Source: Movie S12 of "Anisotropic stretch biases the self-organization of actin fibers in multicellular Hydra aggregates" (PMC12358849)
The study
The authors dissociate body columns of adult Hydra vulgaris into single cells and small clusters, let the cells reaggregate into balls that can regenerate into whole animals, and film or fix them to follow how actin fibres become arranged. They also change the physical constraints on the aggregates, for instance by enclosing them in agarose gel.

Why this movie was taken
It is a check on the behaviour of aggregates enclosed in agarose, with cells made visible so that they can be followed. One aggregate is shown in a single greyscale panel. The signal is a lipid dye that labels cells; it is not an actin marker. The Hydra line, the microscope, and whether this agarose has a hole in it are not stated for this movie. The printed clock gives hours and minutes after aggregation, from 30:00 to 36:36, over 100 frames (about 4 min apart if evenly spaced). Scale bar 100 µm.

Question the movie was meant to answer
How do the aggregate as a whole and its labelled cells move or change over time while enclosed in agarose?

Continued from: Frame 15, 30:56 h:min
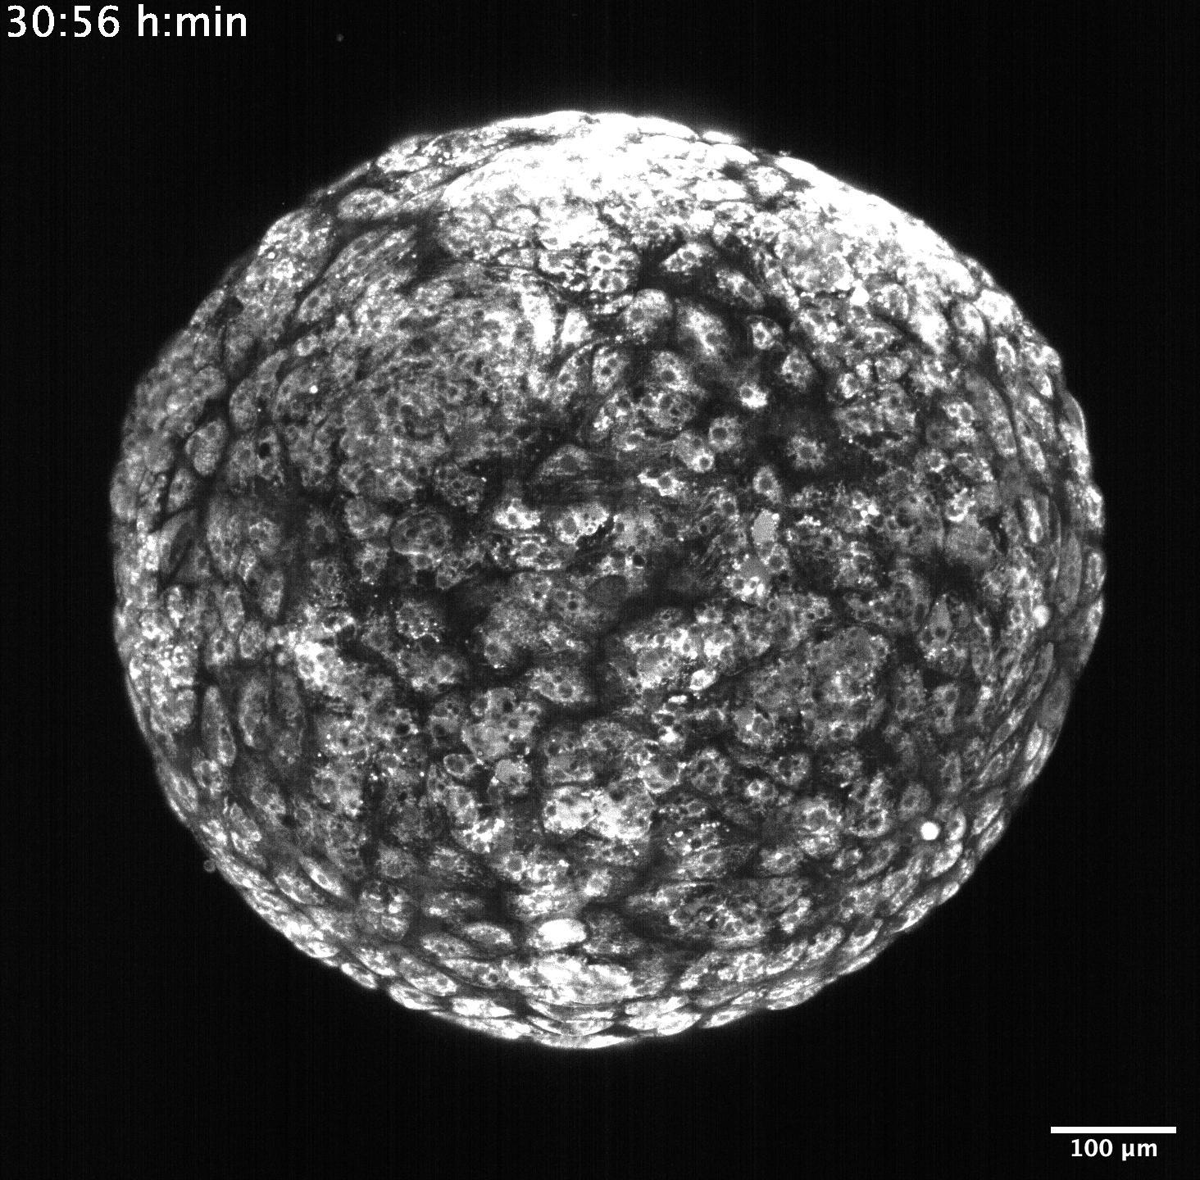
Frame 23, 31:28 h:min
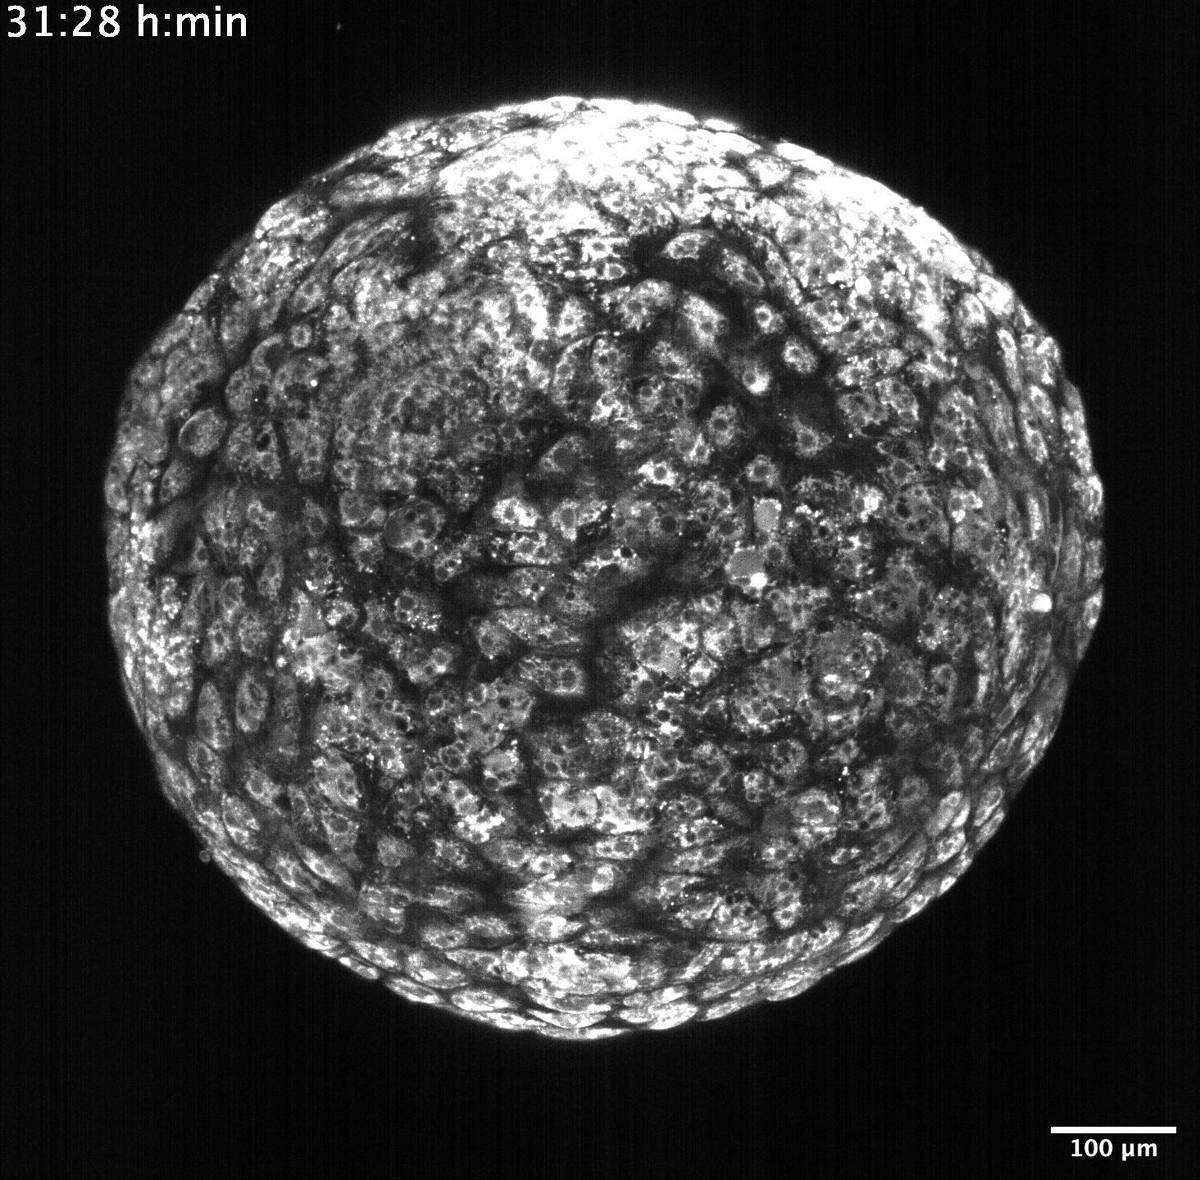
The aggregate still keeps its overall architecture while widening very slightly and while individual cells change shape within it. Over these 32 minutes the ball and the speck outside it move about 10 µm together, so sample drift continues. Diameter grows by about 0.5% and the cells spread by the same fraction, which continues the slow rise and hints at gentle inflation. The isolated cells along the dark seams keep their neighbours, as expected if junctions hold the sheet together without rotation.

The bright round body on the flank opposite the bright sector proves transient: it stays round and bright until about 31:12, then by 31:16 dims and flattens into a smooth patch, which by 31:28 forms a lobed, evenly labelled area against a neighbouring crescent-shaped cell. A second, dimmer round body lies beside it from about 31:04 and is still visible at 31:24. A dying cell engulfed by its neighbour would fit, since Hydra epithelial cells are known to phagocytose apoptotic cells, but a cell that rounded up and then spread again would look similar. A comparable bright body nearer the rim persists, jittering by up to about 8 µm but ending where the drift alone would put it.

Near the centre, a smooth, uniformly labelled cell looks broader, perhaps from spreading or a small depth change.

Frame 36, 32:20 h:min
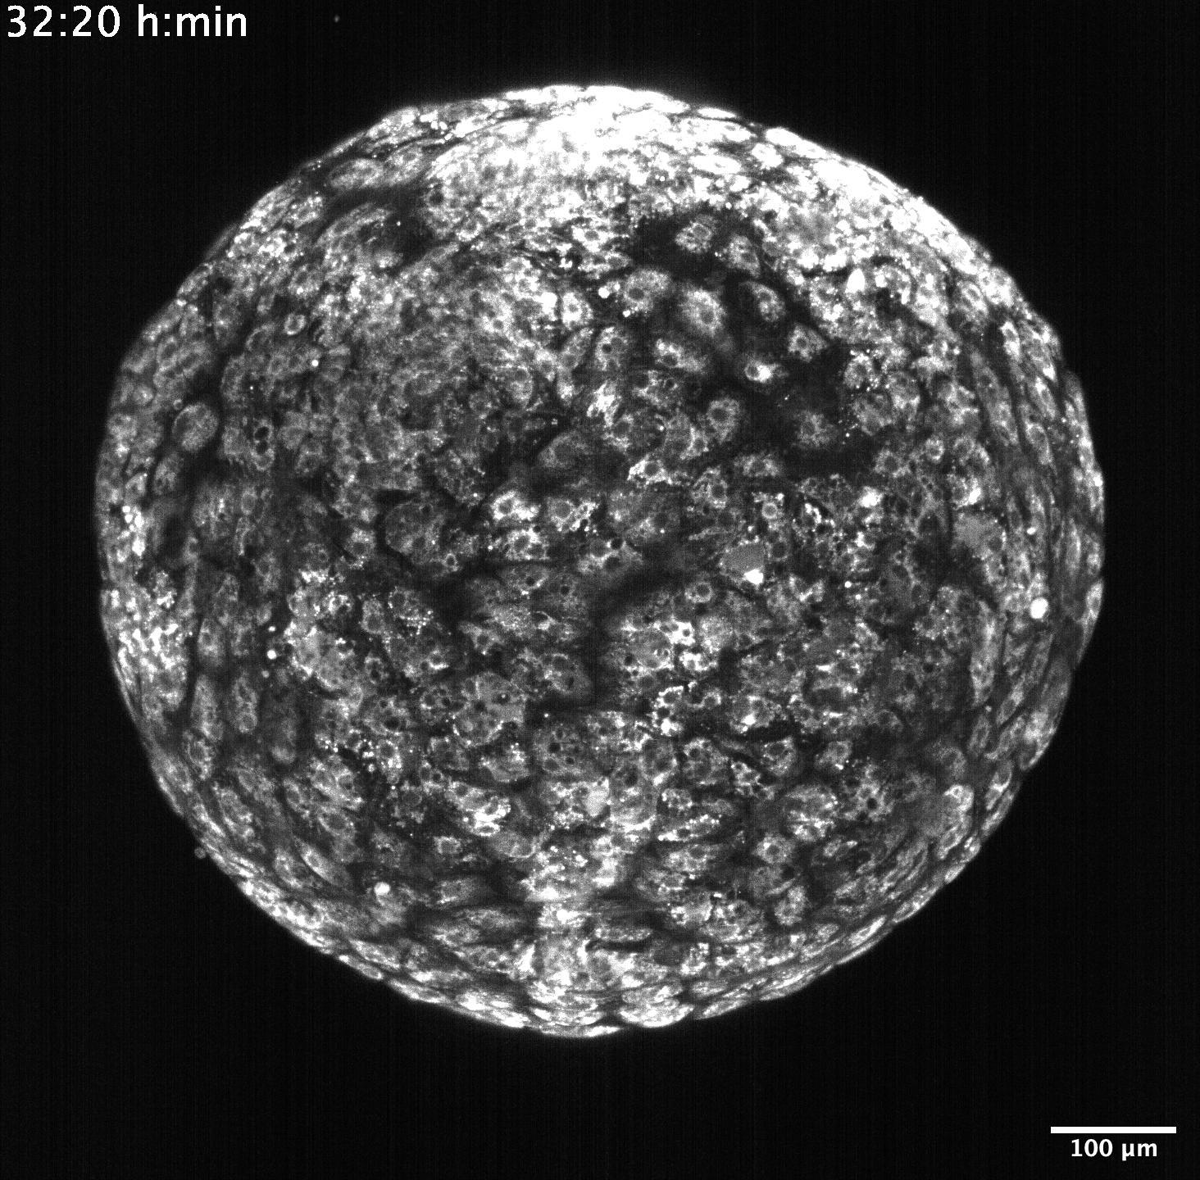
The aggregate keeps swelling slowly while its cells keep their arrangement. The speck in the gel and the ball's centre shift together by about 6 µm, so drift continues, but the rim has also moved outward by a few micrometres on most sides, enlarging the diameter by about 1%, and the cells spread by about the same fraction. Slow inflation fits: Hydra tissue is known to take up water osmotically and fill its cavity (PMC11925399). Gel compression or a focus change remains possible.

The isolated cells beside the bright sector keep their order, although the dark tissue among them looks broader, perhaps from slight stretching or one neighbour dimming. One smooth, uniformly labelled cell narrows and is lost from view by 32:20, while the one beside it remains. It may be moving deeper or leaving the sheet. The bright body near the rim has now moved about 10 µm against the drift, so it is at least slightly mobile, and another appears on the lower flank.

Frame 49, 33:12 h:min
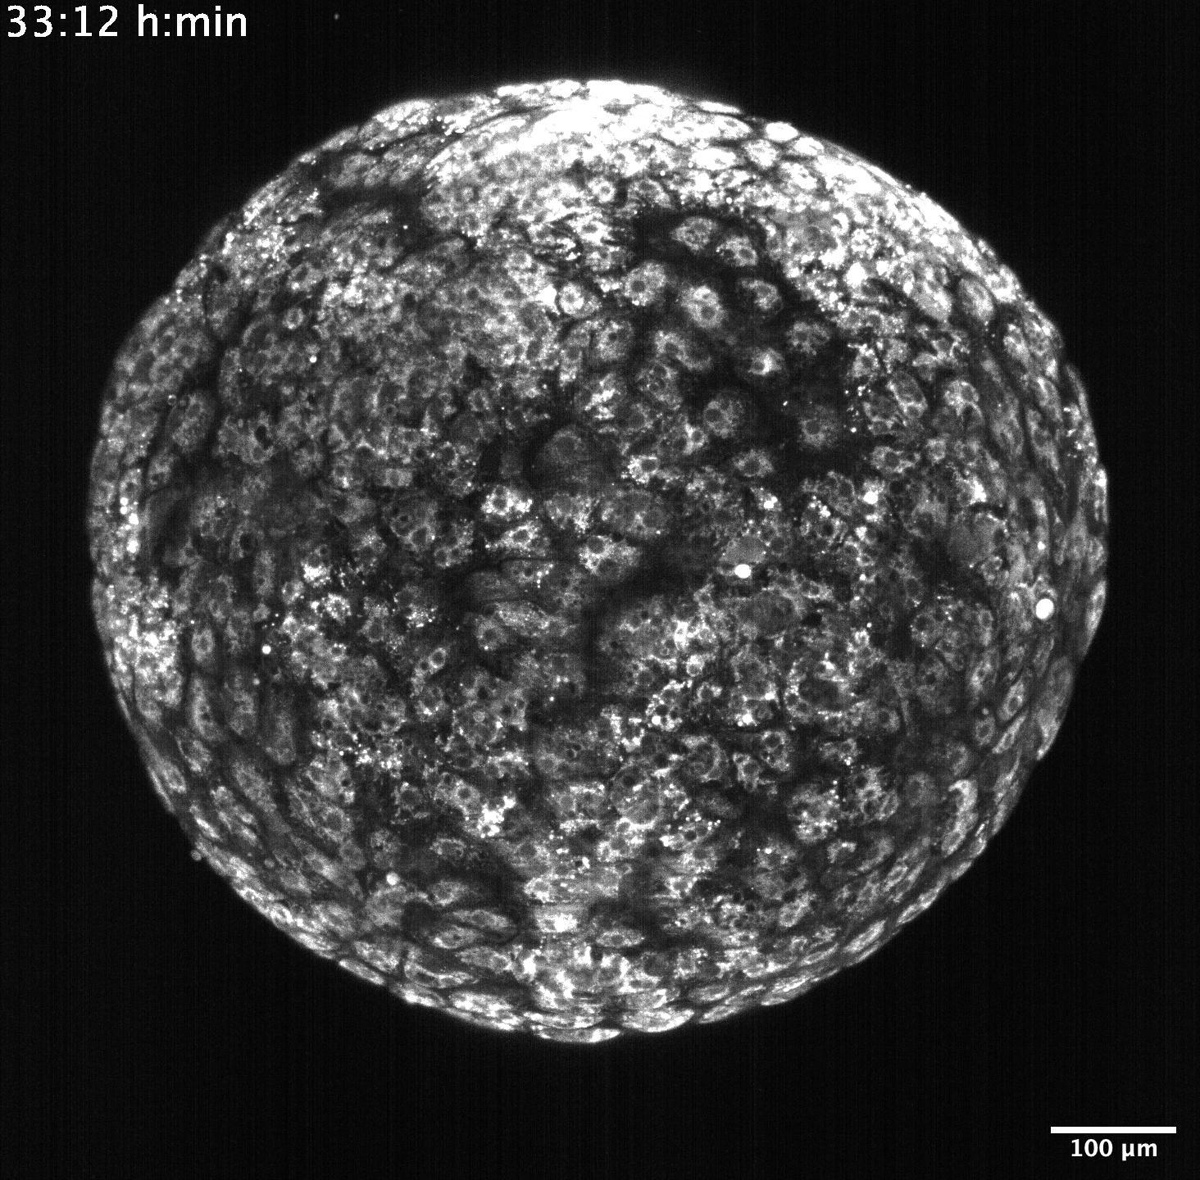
The aggregate continues to swell slowly, with its cell arrangement preserved. Sample drift has nearly stopped, yet the rim moves out by roughly 2 to 7 µm around its edge, another 1% or so in diameter, and the cells spread apart with it. The steadiness of the rise strengthens the case for gradual inflation, probably osmotic water uptake and fluid transport into an internal cavity, though neither is visible and a focus change remains possible. The rim stays closed and no deflation follows, so any added fluid appears to be retained.

The isolated cells beside the bright sector keep their order, which argues against rotation or lasting rearrangement. Cells along that sector's edge look stretched at 32:36 and 32:48 but recover by 32:56, perhaps because a brief muscle twitch moved them during scanning.

Small bodies are more mobile: one beside a smooth, uniformly labelled cell moves about 9 µm along its edge, becoming rounder and brighter, and the lower-flank body shifts roughly 12 µm inward and dims. Migrating interstitial-lineage cells or dying cells handled by neighbours would both fit.

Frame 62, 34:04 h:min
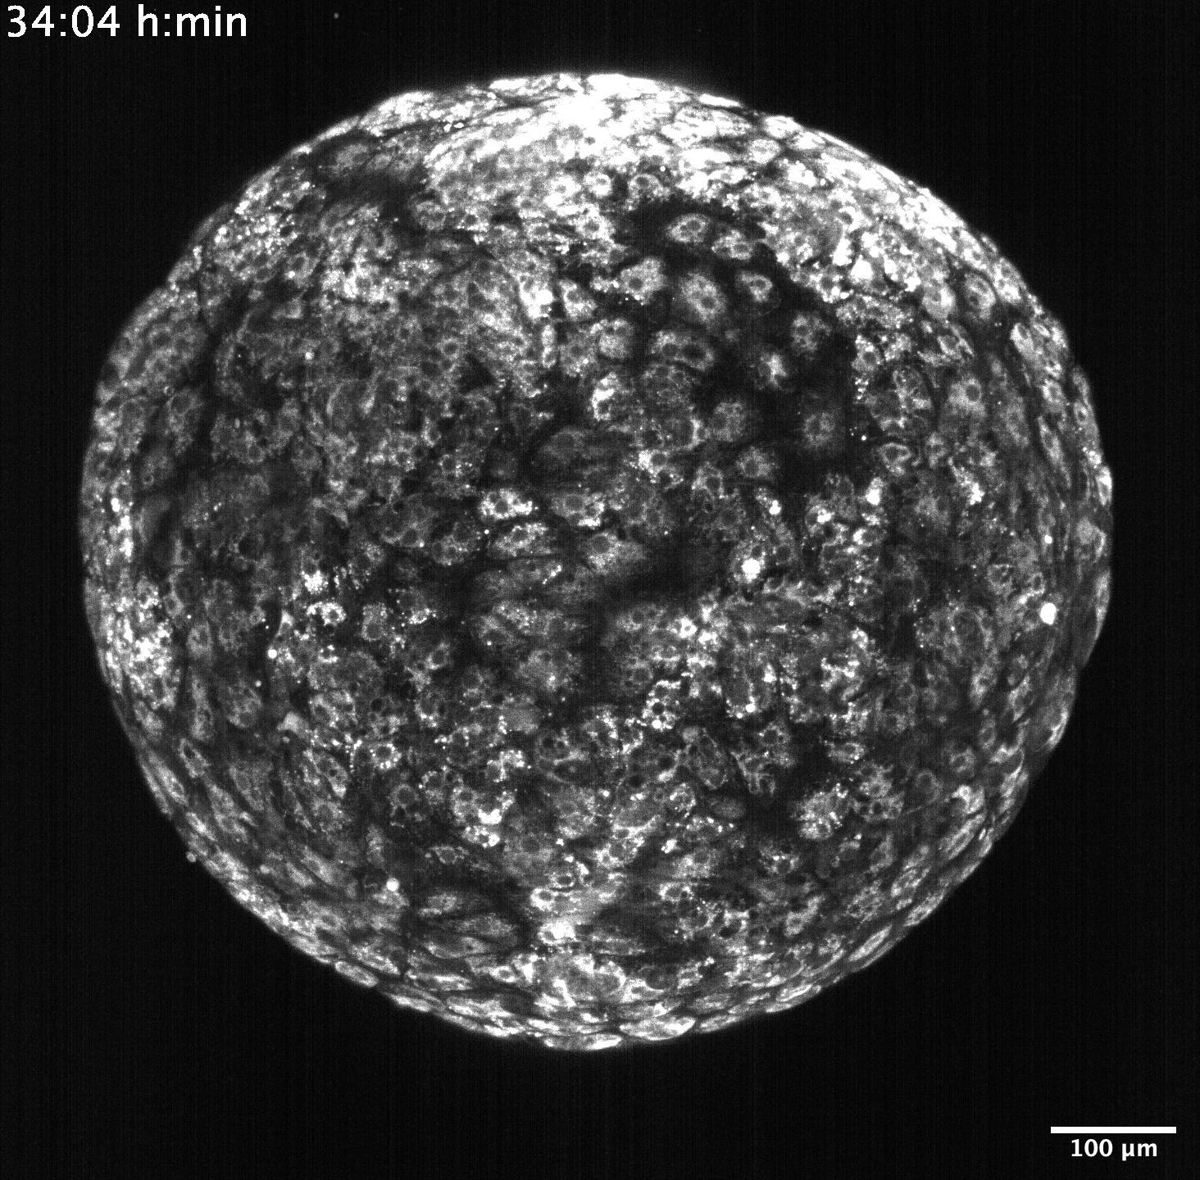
The aggregate keeps swelling slowly and its sheet stretches with it: the diameter grows by nearly 1.5% and the cells facing the viewer spread apart by about the same fraction. The rim advances about 4 to 7 µm on most sides but only about 2 µm at the flank that carries the persistent bright body, while the speck in the gel stays put, so drift cannot explain the growth. Osmotic water entry with fluid transport into a cavity still fits best, although gel loosening or a focus change remains possible. The lagging flank may be stiffer, contracted or held by the gel.

The swelling does not prevent brief local movements. At 33:28 cells facing the viewer are displaced by several micrometres with little change in the rim, and they are nearly back by 33:36, suggesting an elastic response to muscle contraction or a transient roll. The isolated cells beside the bright sector keep their order, but some are spaced more widely, as if stretched without changing neighbours.

The bright body near the centre becomes larger and irregular, while the smooth cell beside it is no longer distinct. Engulfment or fusion is possible, but so is overlap or a depth change.

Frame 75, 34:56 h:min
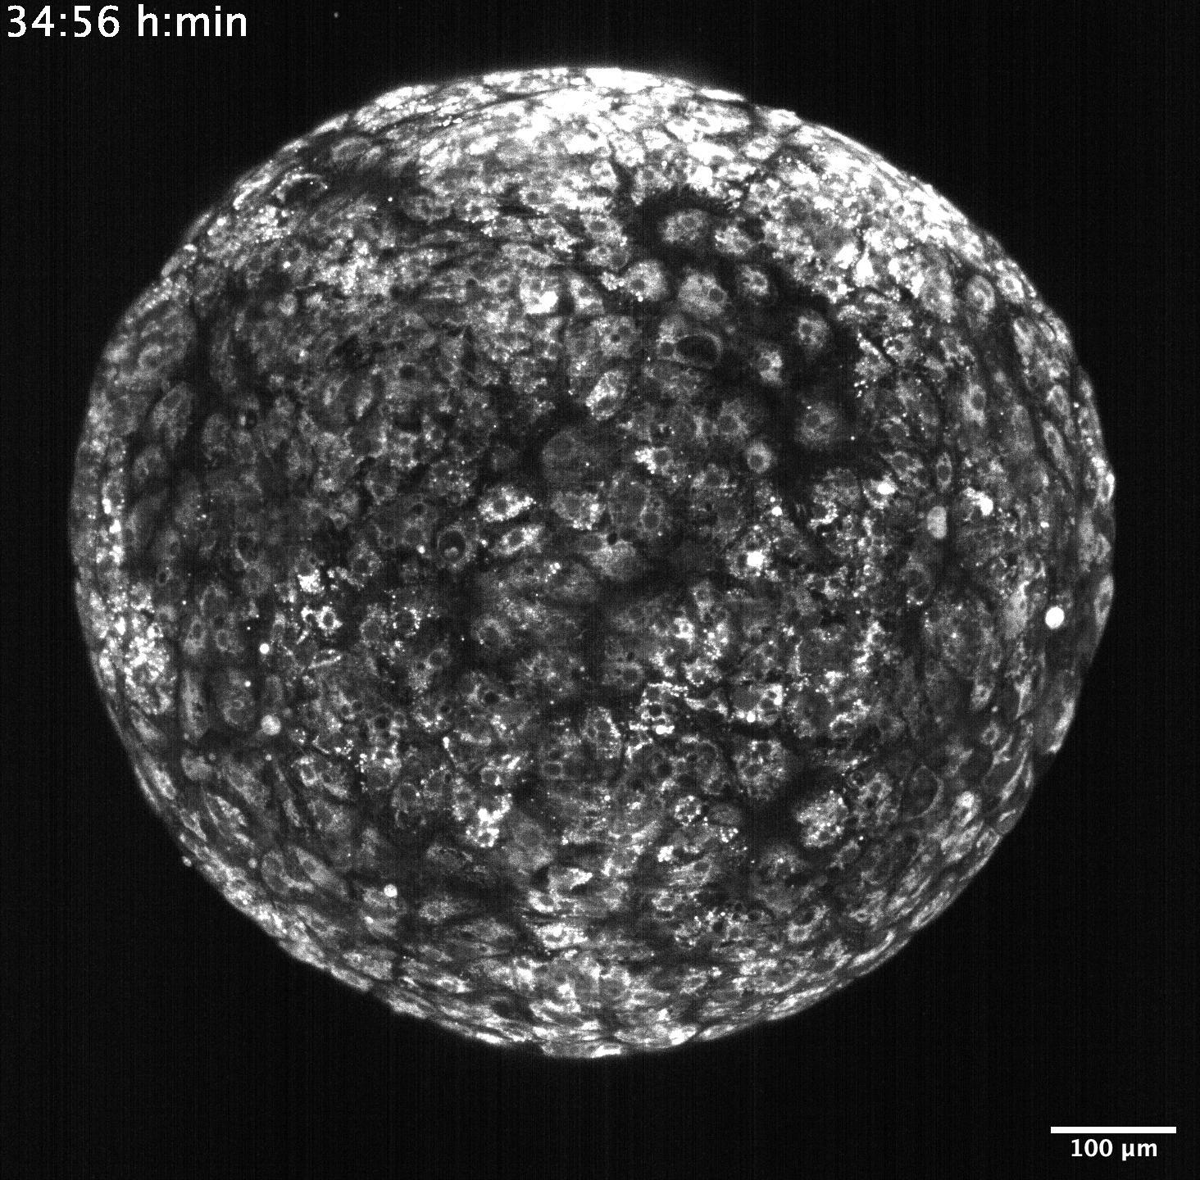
The aggregate keeps inflating, and its cells are carried outward without being rearranged. The diameter grows by a little over 1%: the rim advances about 6 to 7 µm on most sides but hardly at all on the flank nearest the persistent bright body. The speck in the gel stays put, so this is uneven expansion rather than drift, perhaps because tissue or gel resists more there. No deflation appears. The isolated cells beside the bright sector keep their order, so there is still no sign of rotation.

Individual cells remain active. A smooth, uniformly labelled body comes into view on that flank by 34:32, then goes from rounded to elongated while barely moving, as a motile interstitial-lineage cell might when squeezing between epithelial cells. Near the centre, a cell now holds a bright body inside a dark ring. This resembles an engulfed cell in a vacuole and modestly supports the earlier suggestion of phagocytosis, although a nucleus or a differentiating stinging cell could look similar.

